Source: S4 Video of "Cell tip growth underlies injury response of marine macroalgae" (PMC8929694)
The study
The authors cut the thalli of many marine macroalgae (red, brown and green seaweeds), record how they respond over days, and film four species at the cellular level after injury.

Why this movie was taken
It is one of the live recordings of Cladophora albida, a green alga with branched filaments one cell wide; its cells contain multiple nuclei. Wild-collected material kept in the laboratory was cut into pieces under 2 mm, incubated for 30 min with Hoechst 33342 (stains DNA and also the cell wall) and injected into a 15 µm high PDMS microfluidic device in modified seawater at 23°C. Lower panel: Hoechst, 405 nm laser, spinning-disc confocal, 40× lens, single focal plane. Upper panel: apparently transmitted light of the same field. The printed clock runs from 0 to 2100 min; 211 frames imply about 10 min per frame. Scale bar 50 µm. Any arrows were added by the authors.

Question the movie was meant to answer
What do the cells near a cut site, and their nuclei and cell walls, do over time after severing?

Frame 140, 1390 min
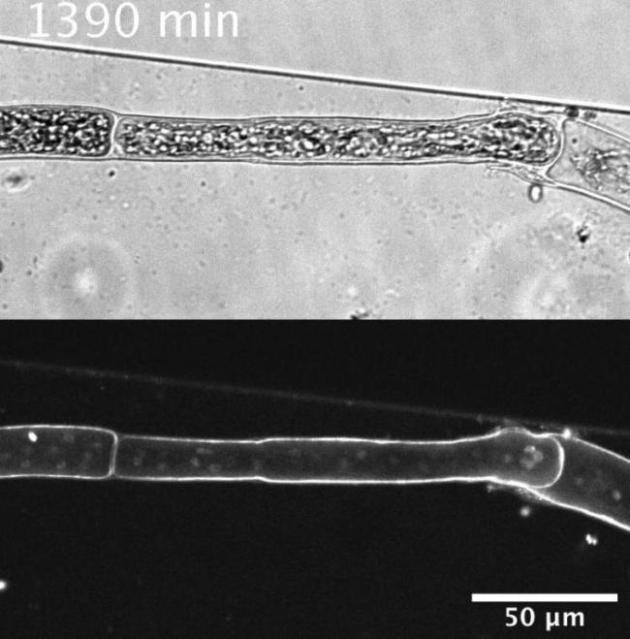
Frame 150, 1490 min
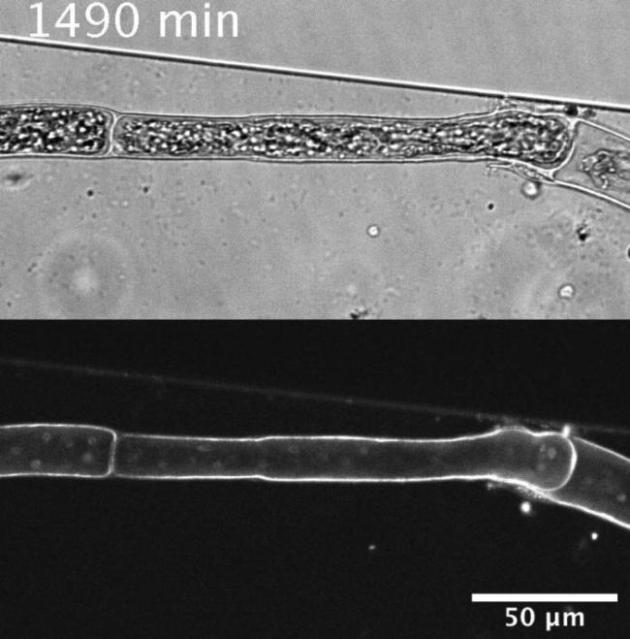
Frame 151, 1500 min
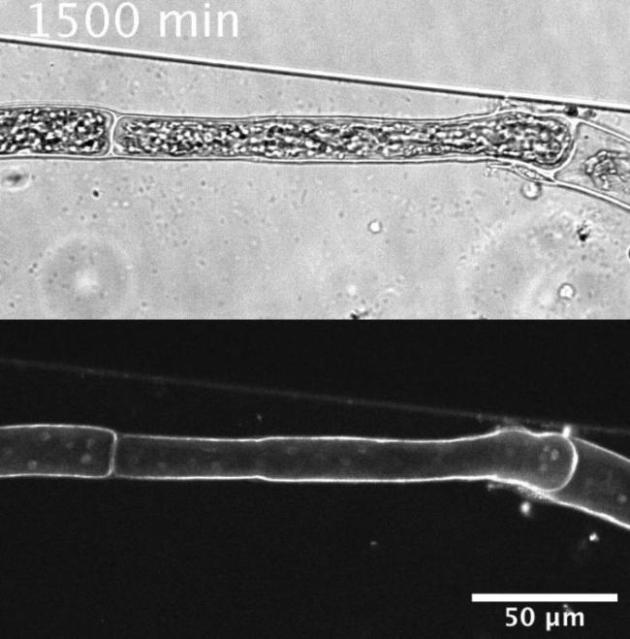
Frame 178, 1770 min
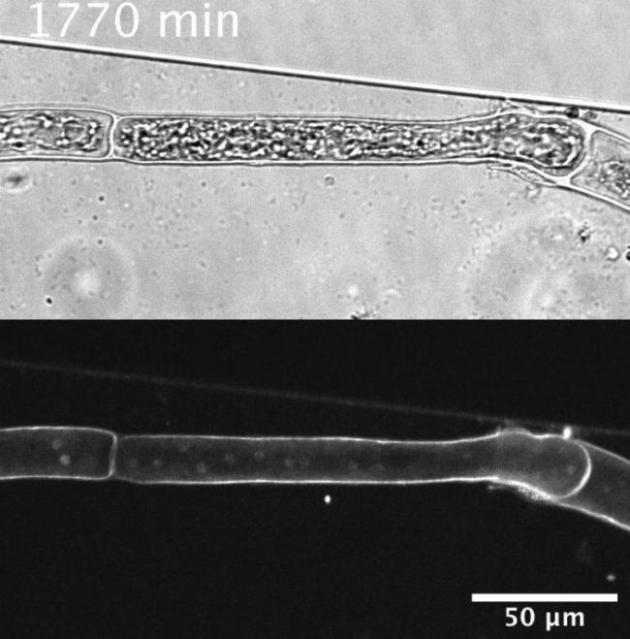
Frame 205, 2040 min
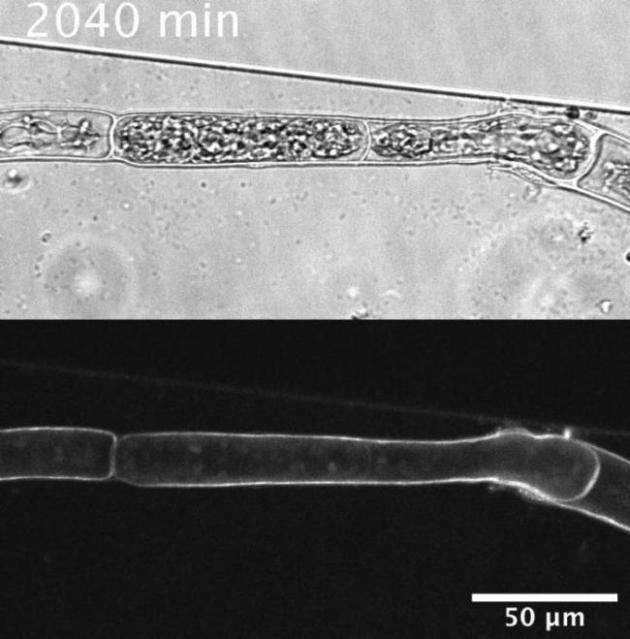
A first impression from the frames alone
The second cell has clearing neighbours on both sides, but only its wound-facing wall grows out. Seen: the third cell's contents drift away from the shared cross wall from about 1200 min, and that end becomes strand-like and clear by 1770-2040 min, much as the terminal cell's base had cleared earlier. Yet the shared wall stays in place and the second cell does not bulge into the third. Inference: withdrawal of a neighbour's cytoplasm is not enough to license invasion; an existing apical-basal polarity, or a real turgor drop in the terminal cell only, may be required. The two ends of one cell thus act as an internal comparison. Caveat: the third cell clears late, when the second cell's growth is already slowing.

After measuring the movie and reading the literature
Retained polarity likely explains the unmoved cell end
In one cut seaweed filament the second cell grew toward the wound while its opposite end wall stayed put, but that opposite end later swelled and sprouted a side branch, so the difference fits the alga's known head-to-tail polarity and does not test whether an emptying neighbour permits invasion.

What is missing comes first: no movie here cuts the apical side of Cladophora, measures turgor or tests viability of a neighbour. The cause is therefore untested, and the counts are one cell in S4 and one in S3.

The first reader saw the second cell push into the terminal cell but not into the third, although the third also clears, and read the two ends as an internal comparison.

The core observation holds in 1 of 1 cell. Third-cell contents begin to retreat at frame 122 and flow at up to 4.5 µm/h, leaving strands. The shared wall stays within about 2 µm, while the wound-facing wall moved 67 µm by frame 91.

The comparison itself is weak. First, on the wound side clearing did not clearly precede invasion: the wall was already bowed and had moved 3.5 µm by frame 19, whereas a clear gap is measurable by frame 31 and visible as a sliver at about frames 16-20. The terminal cell was growing. Second, the far end is not inert. As the tip slows from about 5 to 0.65 µm/h, the rear half starts to widen at frame 146-151, from 12.8 to 18.4 µm, with a shoulder beside the shared wall. Fig 4C continues this filament to 2880 min and marks a branch at that corner.

This is what retained polarity predicts: rhizoid-type extension from the basal end, a lateral branch at the apical end. The paper reports that polarity in all its cases. S3 agrees in 1 of 1 cell. Its far wall faces an apparently damaged neighbour from the start and does not advance relative to the cut collar, while the cut end extends about 179 µm. That damage is judged by appearance only; a texture test did not settle it.

Several results cut against a simple polarity account. Timing could suffice, since the third cell clears as tip growth fades. Turgor remains open: the shared wall ends flat, not reversed, and third-cell width stays constant, so nothing shows it lost pressure. In Dasya (S2) the neighbour invades only after the injured cell has visibly changed, so neighbour death may matter in other algae. Fig 1G shows Cladophora cells emptying by sporulation; remaining strands argue against that here without excluding it.

Closest opened work is the source paper and Griffithsia wound repair (PMC9266221), which also shows pole-specific responses. What remains unstated in the passages read is only the order of events in one cell: apical neighbour withdraws, tip slows, rear widens, branch forms.

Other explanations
1. Turgor difference (about 0.35 as contributor, not exclusive). For: the shared wall bows toward the second cell or is flat, and third-cell width is constant, so there is no sign that its pressure fell below the second cell's. Against as the full account: in S3 the far wall domes into its neighbour yet does not grow. Wall shape is indirect; a wall can set in its shape.

2. Too late (about 0.35 as contributor). For: third-cell withdrawal starts at frame 122, just as tip advance slows from 5 to 2.9 and then 0.65 µm/h. Against as the full account: the cell still widens and divides, and S3 shows no far-end growth when the neighbour is damaged from the start.

3. Neighbour withdrawal licenses invasion on the wound side (under 0.1 in this filament). Against: wall advance begins with or before detectable clearing, into a growing neighbour. Dasya S2 is compatible with a licence by neighbour death.

4. Focus or brightness artefact (under 0.03). Brightness jumps exist, but contents and a nucleus move continuously in the kymographs and brightness was normalised.

5. How the third cell clears: vacuolation or growth at its unseen far end (about 0.75). Sporulation is a rival, since Fig 1G shows Cladophora cells emptying within a day through pores. Against it: strands remain at 2100 and 2880 min, flow is directed along the cell, and no pore was noticed in the visible part. Small swimming cells of unknown origin are present, so it is not excluded.

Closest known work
PMC8929694 (source, opened): same filament. Same: polarity rule, subapical growth, later branch. Differs: does not compare the two end walls or describe the third cell's clearing.
PMC9266221 (Griffithsia monilis, opened, passages read): upper neighbour of a killed cell makes a rhizoidal repair cell from its lower end, lower neighbour an apical repair cell from its upper end. Same: pole-specific responses to a wound. Differs: red alga, fusion, ROS signalling; and both poles respond to a dead neighbour.
PMC5519613 (Aspergillus compartments, abstract only): not a close match.
Left as new: only the timing in one cell (neighbour withdrawal, tip slowdown, rear widening, then the published branch). Searches for Cladophora polarity and regeneration found no open paper; older literature was not reachable.

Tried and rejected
- Phase-correlation drift on a debris patch jumped unreliably, so a wall-following axis was used; one S3 drift window was likewise unusable ('top').
- First width script lost the upper wall at several positions; redone with peak detection. x = 30, and x = 60 before frame 121, remain unreliable and unused. At x = 85 the third cell reads 15.3 µm at frames 4-31 and 16.7 at 61, so it may have widened slightly earlier; not pursued.
- Wound-wall sag at frame 33 (0.61 px) is probably a tracking miss.
- Early shared-wall sag (-0.76 +/- 0.53 px, weak stain) goes the other way, toward the third cell, and was not interpreted.
- S3 texture correlation overlaps between the damaged neighbour (0.93-0.98) and the live cell (0.83-0.96), so it does not establish death.
- S3 template matches for far wall and collar are modest (0.57-0.67 late), so the no-advance figure is good to about 1-2 px.
- Dasya S2 counts against generalising that neighbour death is irrelevant.

